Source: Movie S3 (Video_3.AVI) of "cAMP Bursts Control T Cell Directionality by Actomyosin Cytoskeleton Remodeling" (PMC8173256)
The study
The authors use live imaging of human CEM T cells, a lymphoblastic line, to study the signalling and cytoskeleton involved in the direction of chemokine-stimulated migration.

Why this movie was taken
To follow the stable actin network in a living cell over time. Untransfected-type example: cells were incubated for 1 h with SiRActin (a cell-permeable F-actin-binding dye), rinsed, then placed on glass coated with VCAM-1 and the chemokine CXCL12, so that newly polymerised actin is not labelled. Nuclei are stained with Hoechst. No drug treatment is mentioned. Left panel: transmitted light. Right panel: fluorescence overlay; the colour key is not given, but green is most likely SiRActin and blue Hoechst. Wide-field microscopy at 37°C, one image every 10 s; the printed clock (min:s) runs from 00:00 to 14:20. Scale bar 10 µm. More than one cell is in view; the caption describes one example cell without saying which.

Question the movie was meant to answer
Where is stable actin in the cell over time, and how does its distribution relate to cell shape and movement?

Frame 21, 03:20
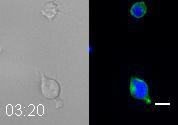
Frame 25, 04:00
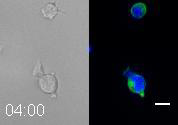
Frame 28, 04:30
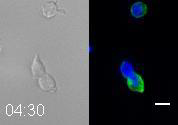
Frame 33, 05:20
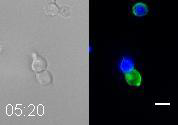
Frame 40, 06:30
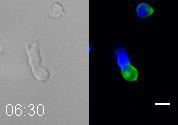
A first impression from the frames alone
The actin knob of a failed front becomes the next rear tip; reversal stalls where the knob disperses. Seen: after the first collapse the knob is drawn into a wedge, and a bright rear-tip spot remains at that pole to about 06:30 while the cell crawls the other way. After the second collapse a brighter knob lasts to about 11:20 but has largely dispersed by 11:50, and the new front then thins and stalls. Inference: a lasting actin condensate could be a short-term polarity memory that turns a failed front into a contractile rear. The upper cell's cap also disperses without a lasting new direction. Continuity between the first knob and the later rear spot is inferred from position.

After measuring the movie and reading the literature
Actin gathered at a failed front marks the new rear
When this T cell's front collapses, stable actin gathers there, and in the cells seen that spot became the rear after two of seven collapses and otherwise spread out or faded; the source paper already reports both outcomes for this same cell.

A migrating T cell keeps its long-lived actin behind the nucleus. The reader noticed that when the front collapses this actin forms a knob there, which once became the new rear and once dispersed as the cell stalled.

First the limits. Nothing here perturbs the knob, so cause cannot be tested. Counting all knobs with a visible outcome, 2 of 7 (3 cells, 2 movies) became the rear of an elongated cell; 5 of 7 did not. The claim holds for these cells only, and a knob does not usually predict a rear.

In the first collapse the lower-right knob brightens from 89 to 228 between frames 20 and 23 and a tip remains while the cell moves away. It dims to 137 at frame 27 before the whole rear brightens, and after about 05:10 the tip is barely above the cell. The opposite front is already visible at frames 17-20, so the knob's brightening did not start the reversal.

In the second collapse the knob is clipped-bright at frames 62-70 and falls from half of the green to 14% by frame 74. The new lower front is largest at frames 69-71, then shrinks, while fresh stable actin builds there from 106 to 248. The plain reading, untested, is another ordinary front retraction. The cell centre still drifts from the old knob, so it loses elongation rather than stopping dead.

Does a longer-lived knob give a lasting direction? In the lower cell, yes by count: at least 250 s against 100 and 80 s. But the long value includes the rear itself, which is bright by definition. Movie 4 goes against it: its two knobs last 200 and 210 s, and only the first becomes a rear. The upper cell's cap lasts 140 s with almost no movement. With seven events this is unresolved.

The paper states both outcomes for this movie: on a direction change stable actin moves to the failed front, 'which will constitute the new back'; on rounding it redistributes around the membrane. The Fig S2A legend numbers these steps (image not available). Figs 1-5 were all viewed; Fig 2 quantifies the shift in many cells with myosin IIA, and Fig 5 places cAMP upstream.

The nearest other paper I opened shows myosin II making an established rear resist reversal in neutrophil-like cells. What is left as new is the lifetime-as-memory idea and one possible competition between poles; neither is shown. The finding is real in outline, partly over-read, and in the source paper.

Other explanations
1. Knob lifetime is a polarity memory that sets the next rear (about 8%). FOR: within the Movie 3 lower cell the rear-forming signal lasts longest (at least 250 s against 100 and 80 s). That measure is partly circular, since a rear is bright by definition. AGAINST: Movie 4's second knob lasts as long as its first (210 and 200 s) but gives 2.2 px against 6.6 px of shift and no new elongated polarity; the upper-right cap lasts 140 s with 1.6 px; the new front precedes knob brightening in the first reversal. Dispersal may follow rounding rather than cause it.
2. The later rear spot forms independently of the knob (about 25%, as a partial contribution, compatible with the best explanation). FOR: dimming at f25-27 and brightening of the whole rear at f28-30 as the nucleus moves forward. AGAINST: a tip is visible through this interval.
3. Focus, thickness or display effect (about 5%). FOR: wide field, clipping. AGAINST: knob and body change oppositely at f62-68 and the other cell does not covary.
4. Near contact with the upper cell triggers the second collapse (about 10%, trigger only). FOR: close approach at f52-60. AGAINST: the first collapse and Movie 4's have no visible neighbour.

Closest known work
PMC8173256 (source, opened): same movie, same two outcomes, same naming of the site as the new back. Left as new: only the lifetime/memory idea, which is untested and gets mixed support here. PMC8595366 (passages opened): in HL60 neutrophil-like cells myosin II makes an established rear resist reversal and redistributes more slowly than the Cdc42 response; it cites Prentice-Mott 2016 for directional memory from long-lived cytoskeletal asymmetries (not opened). Differs: optogenetic trigger, other cell, no SiR-actin knob. PMC7877599 (abstract only): short- and long-term directional memory in amoeboid cells. PMC7725310 (abstract only): cortical F-actin/myosin in pseudopod control.

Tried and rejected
Lifetime-to-outcome across 7 events: mixed, and circular for rear-formers; its peak frame for event 1 is f43, in the rear phase, not the knob phase, so its displacement is not comparable with the others. Display scaling: no positive covariation. Duplicated frames: none. Knob before new front: not so in the first reversal. Fixed-axis pole measure: output truncated, replaced by a check. Transmitted-light texture below the cell is unreliable at f61-64 and f81-87, so only f65-76 is used. Fig S2 image: not available. My first draft said the second knob was 'not clearly shorter-lived'; a check contradicts this for Movie 3 (100 s against at least 250 s) and it is withdrawn. It holds only for Movie 4.

